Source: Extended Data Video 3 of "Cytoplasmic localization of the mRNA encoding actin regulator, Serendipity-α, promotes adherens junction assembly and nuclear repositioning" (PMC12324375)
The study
The authors study cellularization, when plasma membrane furrows grow in around the roughly 6000 nuclei at the surface of the syncytial embryo in nuclear cycle 14. They ask what the F-actin-binding protein Serendipity-α (Sry-α), and the location and translation of its mRNA, do in this process.

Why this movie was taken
It is the control for embryos injected with a translation-blocking sry-α morpholino. This live embryo (Histone-GFP; Gap43-mCherry stock) received a control morpholino. Magenta is Histone-GFP, marking nuclei; the membrane marker is not shown. The drawn orange line marks the vitelline membrane, a shell around the embryo used as the surface reference. The white arrow follows one nucleus relative to that line. Single panel after a title card; a single-plane confocal (Airyscan) cross-section at the embryo equator, ventral side, surface at the top. One image per minute; the clock is in minutes, with 1 min the start of cellularization and 58 min the last frame. Scale bar 10 µm.

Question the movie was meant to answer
In a control-injected embryo, what happens to the shape of the nuclei and their distance from the embryo surface during cellularization?

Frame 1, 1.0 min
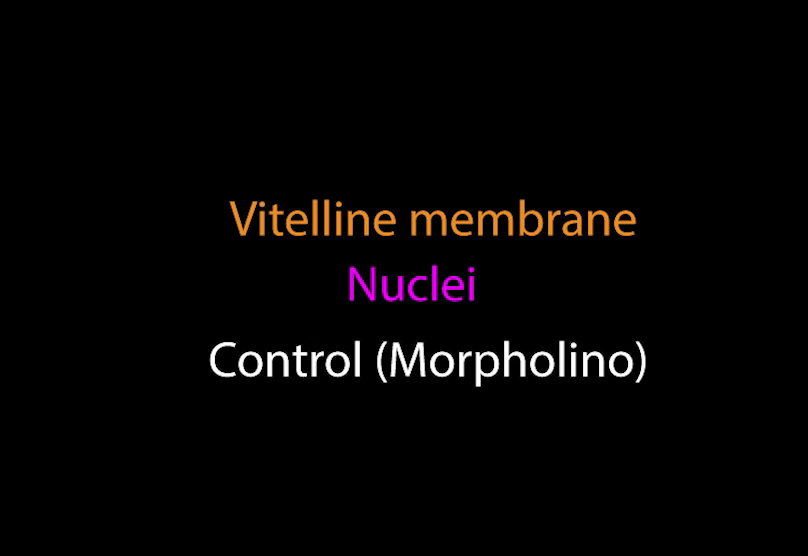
The Drosophila embryo at this stage is a single syncytial cell, with roughly 6000 nuclei docked in a layer beneath its plasma membrane. In nuclear cycle 14 the nuclei pause in interphase while the membrane furrows inward between them, fed by vesicle traffic and tipped by an actomyosin network, until each nucleus is enclosed in a columnar cell. In other work, centrosomes sit on the apical side of each nucleus and send microtubules down around it like a basket, while cortical F-actin shapes the surface above. As zygotic transcription rises, nuclei normally lengthen along the apical-basal axis, which needs microtubules and nuclear-envelope proteins such as Kugelkern.

Sry-α binds F-actin and helps stabilise it at the furrow tips. The study blocks its translation with a morpholino; this embryo received a control morpholino, so it should show normal behaviour plus any effect of injection. Histone-GFP reports chromatin, and so nuclear outline and position, against the rigid vitelline membrane. Furrows are not displayed, so their progress can only be inferred.

This frame is only the title card, so it shows no nuclei yet. At the onset of cellularization I would expect small, roundish nuclei close to the surface, which the first images must confirm.

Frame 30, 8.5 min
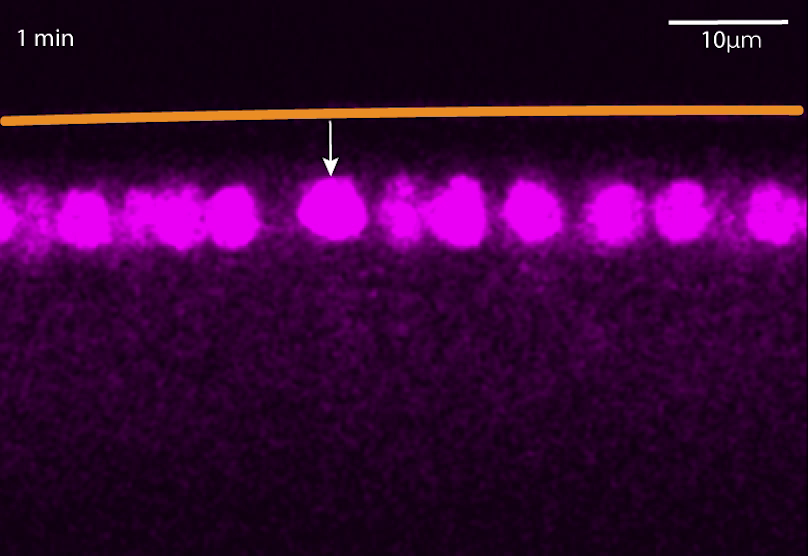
At the start of cellularization (clock 1 min), the embryo holds its nuclei in a single layer just under the surface. The histone signal shows compact, roughly round nuclei about 5-6 µm tall and nearly as wide, which confirms the expected starting shape. Their aligned tops lie about 5 µm below the vitelline membrane. That gap would hold the fluid-filled perivitelline space, the folded plasma membrane and a thin apical cytoplasm with the centrosomes, so it is not all cytoplasm.

The shared depth suggests that every nucleus is held by similar cortical anchoring, probably microtubules from the apical centrosomes working with cortical actin. The roundness suggests that lengthening has barely begun. Fainter, partly overlapping nuclei are probably neighbours grazed by the optical section, so their apparent size and spacing are unreliable. The weak signal deeper down probably includes the maternal pool of histone not yet in chromatin. This is the baseline for later shape and depth; no movement can be judged yet.

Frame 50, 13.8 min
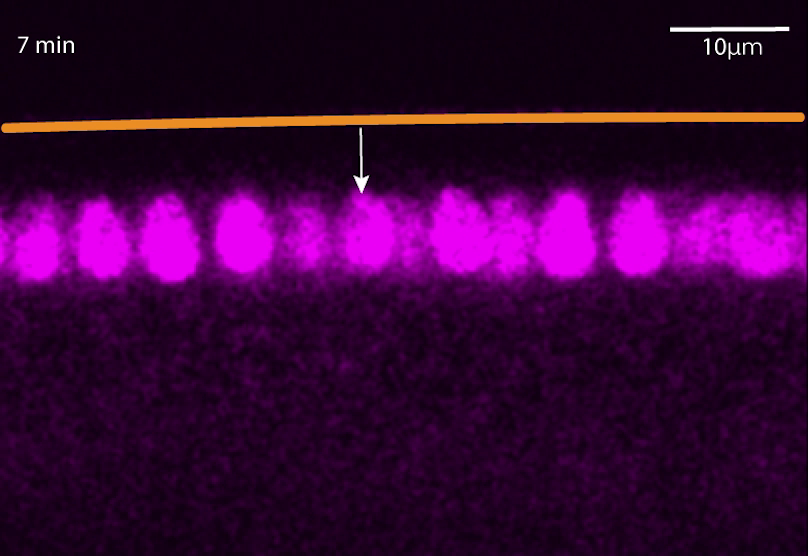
The nuclei have begun to grow and lengthen along the apical-basal axis. By clock 7 min most clear profiles are about 6.5-7 µm tall, up from 5-6 µm, while staying about 5 µm wide. Taller at similar width suggests added volume as well as reshaping, probably from nuclear import after mitosis, with perinuclear microtubules directing the growth downward.

The nuclear bottoms sink about 1.5-2 µm relative to the vitelline membrane, but the tops only about 0.5-1 µm, so the apical ends remain near the surface while lengthening proceeds mainly basally. Several nuclei are now egg-shaped, narrower apically, perhaps because centrosomal microtubules constrain that end.

The whole row also slides together by about 4 µm along the surface, fastest up to 5 min and almost stopped by 7 min, while individual nuclei brighten or fade as they pass through the section. This could be cortical flow after mitosis or the embryo shifting. The arrowed profile can be traced through the slide, but it dims, so it may be leaving the plane; the layer-wide trend is safer evidence than the arrow alone.

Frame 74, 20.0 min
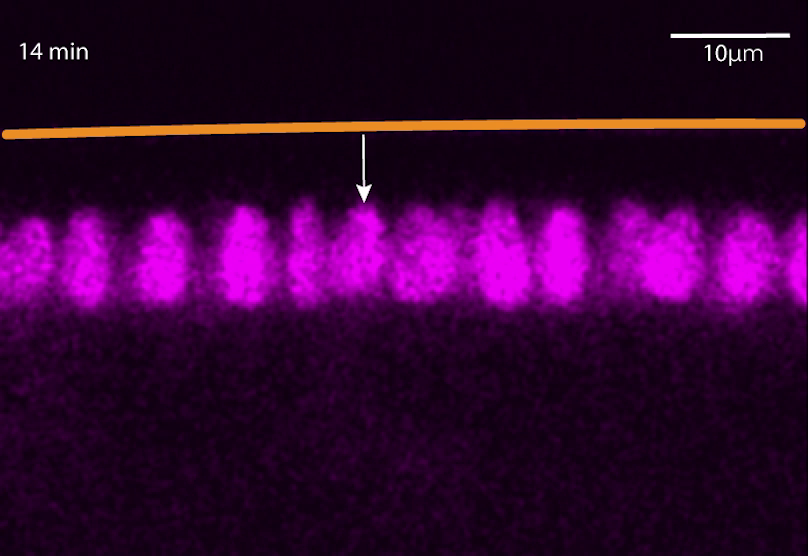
The nuclei keep lengthening along the apical-basal axis, now becoming slimmer as they do so. By clock 14 min the clear profiles are about 7.5-8 µm tall, up from 6.5-7 µm, while most have narrowed from about 5 to about 4-4.5 µm. Unlike the earlier interval, this looks more like reshaping at roughly constant volume than swelling, although the early histone signal is bright enough to saturate, which would make nuclei look wider before it weakens. Perinuclear microtubules and a nuclear envelope remodelled by newly made Kugelkern are plausible causes; in other work nuclei lacking Kugelkern stay rounder, shorter and wider (PMC11450824). Furrow progress is not visible.

The nuclear bottoms descend gradually by about 1.5-2 µm relative to the vitelline membrane, whereas the tops move only about 0.5-0.7 µm. The apical ends thus remain held near the surface. The egg shape persists throughout, with the apical third roughly 0.6-0.75 times as wide as the basal third, so the nuclei slim along their whole length rather than losing the apical taper. The arrowed nucleus sinks only slightly at its apical end but fades, probably because it is leaving the section.

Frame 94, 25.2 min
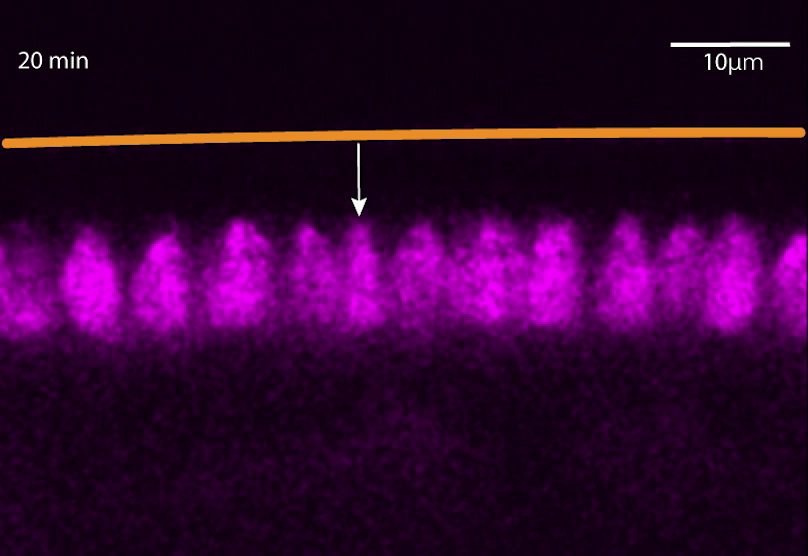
The nuclei continue to lengthen mainly at their basal ends. By clock 20 min most clear profiles are about 8-8.5 µm tall, up from 7.5-8 µm. Their bottoms descend gradually by about 1-1.5 µm relative to the vitelline membrane, while the tops sink only about 0.5-0.7 µm, so apical anchoring still appears to hold.

Many nuclei keep a tapered apex and broader base, and at mid-height they are about 4 µm wide, a little slimmer than at 14 min. Taller and slimmer together mean that the profile area has hardly changed, which fits reshaping at nearly constant volume better than swelling. The apical taper is consistent with centrosomal microtubules converging there and confining that end, although neither is labelled.

The arrowed nucleus sinks by a similar small amount at its apical end but appears slimmer and fainter than several neighbours. It may be only partly in the section, so its width is a poor measure of shape.

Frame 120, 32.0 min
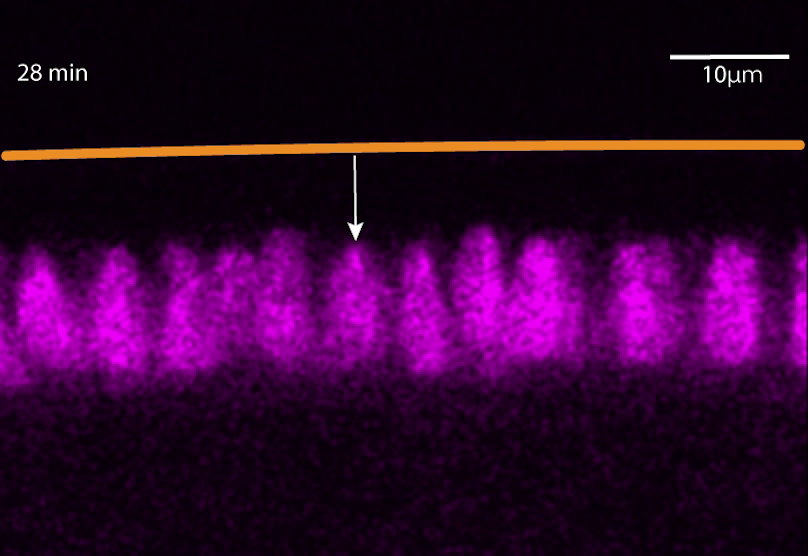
The nuclei are still lengthening basally, but their apical ends are less evenly aligned. By clock 28 min clear profiles are about 10 µm tall, up from 8-8.5 µm, and about 4 µm wide. Their bottoms descend steadily by about 2-2.5 µm relative to the vitelline membrane, the fastest basal growth since the first minutes, while the tops sink only about 0.5 µm. That fits continued elongation guided by the perinuclear microtubules.

Neighbouring tops now differ in depth by about 1.5 µm. The arrowed profile holds near 6.5-7 µm until about 24-26 min, then reads about 7.5 µm at 27-28 min, but several neighbours sink slightly at the same time, so this looks like a small shift of the row rather than an event in one nucleus. One nucleus near the end of the row shows a compact bright spot at its apical tip at 22-25 min, perhaps an early patch of condensed heterochromatin, though most nuclei do not.

The small apical steps since the start add up to roughly 2-3 µm of sinking, so apical anchoring limits descent rather than preventing it.

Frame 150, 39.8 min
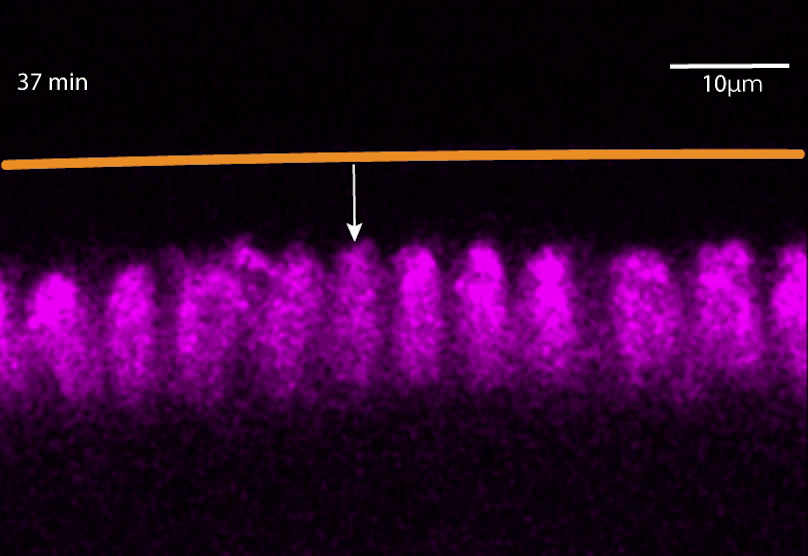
The nuclei reach nearly their full height and their chromatin becomes polarised. Clear profiles grow from about 10 to 10.5-11 µm by clock 30-31 min, their bottoms descending only another 0.5-1 µm; from then to 37 min neither height nor basal depth increases measurably. Elongation therefore seems to level off here, although fading basal signal makes the lower edge uncertain. Many nuclei are now columnar, with blunter tops.

From about 31-34 min, Histone-GFP becomes concentrated in the apical part of many nuclei, leaving the basal part fainter. In other work, nuclei at this stage hold pericentromeric heterochromatin apically in a Rabl arrangement, compacted with HP1 (PMC8116211); that probably explains the bright caps, although uneven sectioning could contribute.

The tops do not sink in this interval. Between 30 and 31 min most of them step about 0.5-1 µm back toward the vitelline membrane together and then hold. A shift shared by most of the row suggests slight movement of the embryo or of the reference line, helped by the brightening apices, rather than nuclei climbing individually. Depth remains uneven: the two nuclei at one end of the row have tops about 9 µm deep, while many others, including the arrowed one, lie near 7-7.5 µm.

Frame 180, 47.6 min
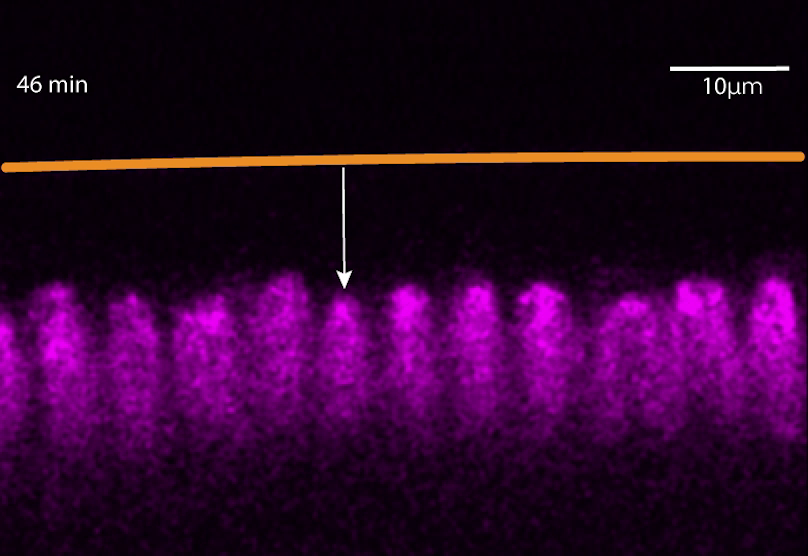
The nuclei now move basally as whole bodies, a change from lengthening beneath nearly fixed tops. From about 38 min their tops and bottoms sink together by roughly 2.5-3 µm relative to the vitelline membrane. The arrowed profile goes from about 7 to almost 11 µm deep by 46 min, and most neighbours reach about 10-11 µm. Height changes little, at roughly 10-11 µm in clear profiles, although blurred basal ends make this approximate.

Because almost the whole row sinks progressively, this is unlikely to be a sectioning effect. The apical tether has probably loosened or lengthened, while cytoplasmic flow or microtubule motors carry the nuclei inward. In ventral cells apical constriction also drives cytoplasm and nuclei toward the base (PMC6276876), but that belongs to gastrulation, whereas this starts about 38 min into a process that takes roughly an hour (PMC3820746), so it is a poor explanation for the onset. With the membrane hidden, some of the gap could instead come from the cell surface leaving the vitelline membrane.

Bright chromatin caps persist apically, so the nuclei keep their polarity as they descend, consistent with a retained Rabl arrangement.

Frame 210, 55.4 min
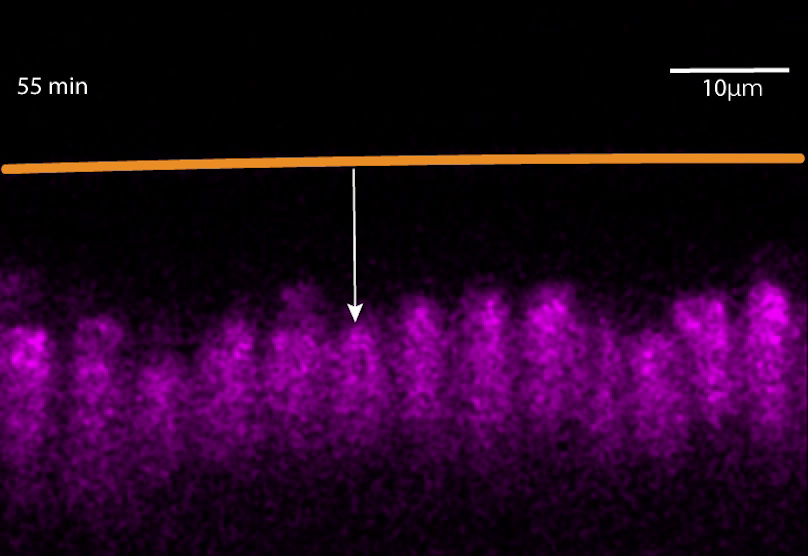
The row keeps descending until about 52 min, but unevenly, and its nuclei then settle at different depths. Every nucleus that can be followed sinks between 46 and 52 min, by anything from less than 1 to about 5 µm, so the layer average deepens by almost 2 µm before it levels off. The arrowed profile goes from about 11 to roughly 13-14 µm below the vitelline membrane by 50-52 min, then stays near 13 µm. One nucleus toward one end reaches about 15-16 µm, and a pair toward the other end reaches about 14 µm, while several nuclei between and beside them stay near 10-11 µm.

This stagger suggests that local forces in each forming cell now add to whatever moves the layer as a whole. In other work, ventral mesoderm cells constrict apically and their nuclei move basally; that could be starting here, but the hidden membrane leaves it untested. Crowding of the tall nuclei is an alternative.

Clear profiles remain columnar at about 10 µm tall, so lengthening has levelled off. The deepest nucleus leaves a paler piece above it at 47-50 min, and a neighbour carries a bright hollow cap about 3 µm across at 51-54 min. Overlapping nuclei or oblique sectioning could explain both, so some apparent depth differences may also come from sectioning.

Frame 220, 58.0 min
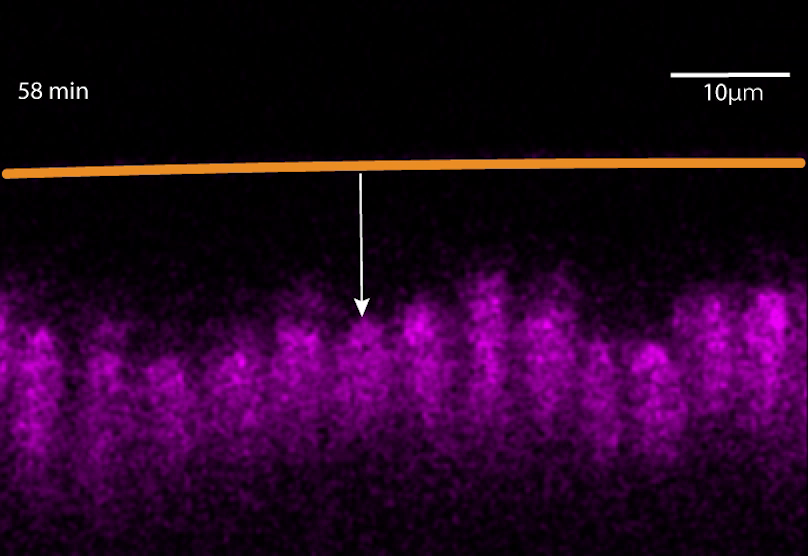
The nuclei have largely stopped descending and hold staggered depths. The arrowed profile reads about 13-14 µm below the vitelline membrane at 55-56 min and about 12.5 µm at 57-58 min, a difference too close to frame-to-frame variation to call a return toward the surface. Clear profiles remain columnar at about 9.5-11 µm tall, with blurred basal ends, so lengthening has not resumed.

Two adjacent nuclei have tops near 14-14.5 µm, while those on either side sit at about 10.5-11 µm; beyond the arrowed nucleus on the other side, another pair lies at about 14-15 µm. Deep positions on both sides favour local positioning, perhaps by uneven apical constriction or crowding in the new epithelium, over a tilted layer, though sectioning could exaggerate it. No nucleus is seen to travel back up to a very shallow position.

Overall, this control embryo's nuclei changed from round, 5-6 µm bodies to columns about twice as tall. Their tops moved from about 5 µm to roughly 9-15 µm deep, mostly in a late phase after elongation. Without the membrane, that descent cannot be matched to furrow completion.

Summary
The syncytial embryo holds its nuclei in one layer beneath the surface while, in other work, furrows grow between them and centrosomal microtubules surround each nucleus. At 1 min the nuclei are round, 5-6 µm tall, with tops about 5 µm below the vitelline membrane.

From 1 to about 31 min they lengthen mainly basally, reaching 6.5-7 µm at 7 min, 8-8.5 µm at 20 min, 10 µm at 28 min and 10.5-11 µm at 31 min, becoming slimmer with a tapered apex. Elongation then levels off. Their tops sink only about 2-3 µm up to 37 min, so an apical tether, probably microtubules and cortical actin, seems to limit descent. Histone-GFP becomes concentrated apically in many nuclei from about 31-34 min.

From about 38 to 52 min the nuclei sink as whole bodies by roughly 4 µm on average while height barely changes. The descent becomes uneven after about 46 min, and the arrowed profile is near 13-14 µm deep at 50-52 min. The nuclei then hold staggered depths, about 9-15 µm at 58 min. Furrows and cytoskeleton are not shown, so the forces are inferred.

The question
In this control embryo the nuclei change from round to columnar, roughly doubling in height, and move away from the surface. Clear profiles are 5-6 µm tall at 1 min, 6.5-7 µm at 7 min, 10 µm at 28 min and 10-11 µm at 46 min; at 58 min, 9.5-11 µm. The arrowed profile's top goes from about 5 µm deep to 7 µm by the mid-thirties, almost 11 µm at 46 min and about 12.5 µm at 58 min.

The movie answers clearly for the direction of both changes, but only partly for amounts: it is one embryo and one plane, and although the arrowed profile has a continuous track, its changing brightness means it may not be one nucleus throughout. It cannot show Sry-α's role alone. In the study's companion movies, a buffer-injected control starts the same late descent near 38 min and its layer reaches about 13 µm, whereas nuclei in a sry-α morpholino embryo lengthen but then move back toward the surface after about 45 min. So the late descent looks like normal behaviour that needs Sry-α, rather than an injection effect.

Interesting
1. Elongation and descent are largely separate: nuclei lengthen until about 31 min, pause, then sink from about 38 min. Different machinery may drive each, such as microtubules first and, later, tether release or another force that depends on Sry-α and F-actin. I am fairly sure of the timing, unsure of cause. Apical constriction fits the onset poorly, because it belongs to gastrulation. Showing the Gap43-mCherry channel would relate descent to furrow depth and any surface retreat; acute microtubule, actin or myosin inhibition would test the forces.

2. Chromatin becomes brighter apically from 31-34 min, which could be compacting pericentromeric heterochromatin in a Rabl arrangement (PMC8116211). I am moderately sure of the pattern, though basal blur could exaggerate it. Imaging HP1 and a centromere marker in three dimensions would test this.

3. After about 50 min neighbouring nuclei differ in depth by up to about 6 µm, perhaps through uneven apical constriction or crowding. My confidence is low to moderate, because a single plane may cut nuclei obliquely. Volume imaging with labelled myosin and membrane, compared with lateral cells and uninjected embryos, would separate mesoderm behaviour, crowding and injection effects.

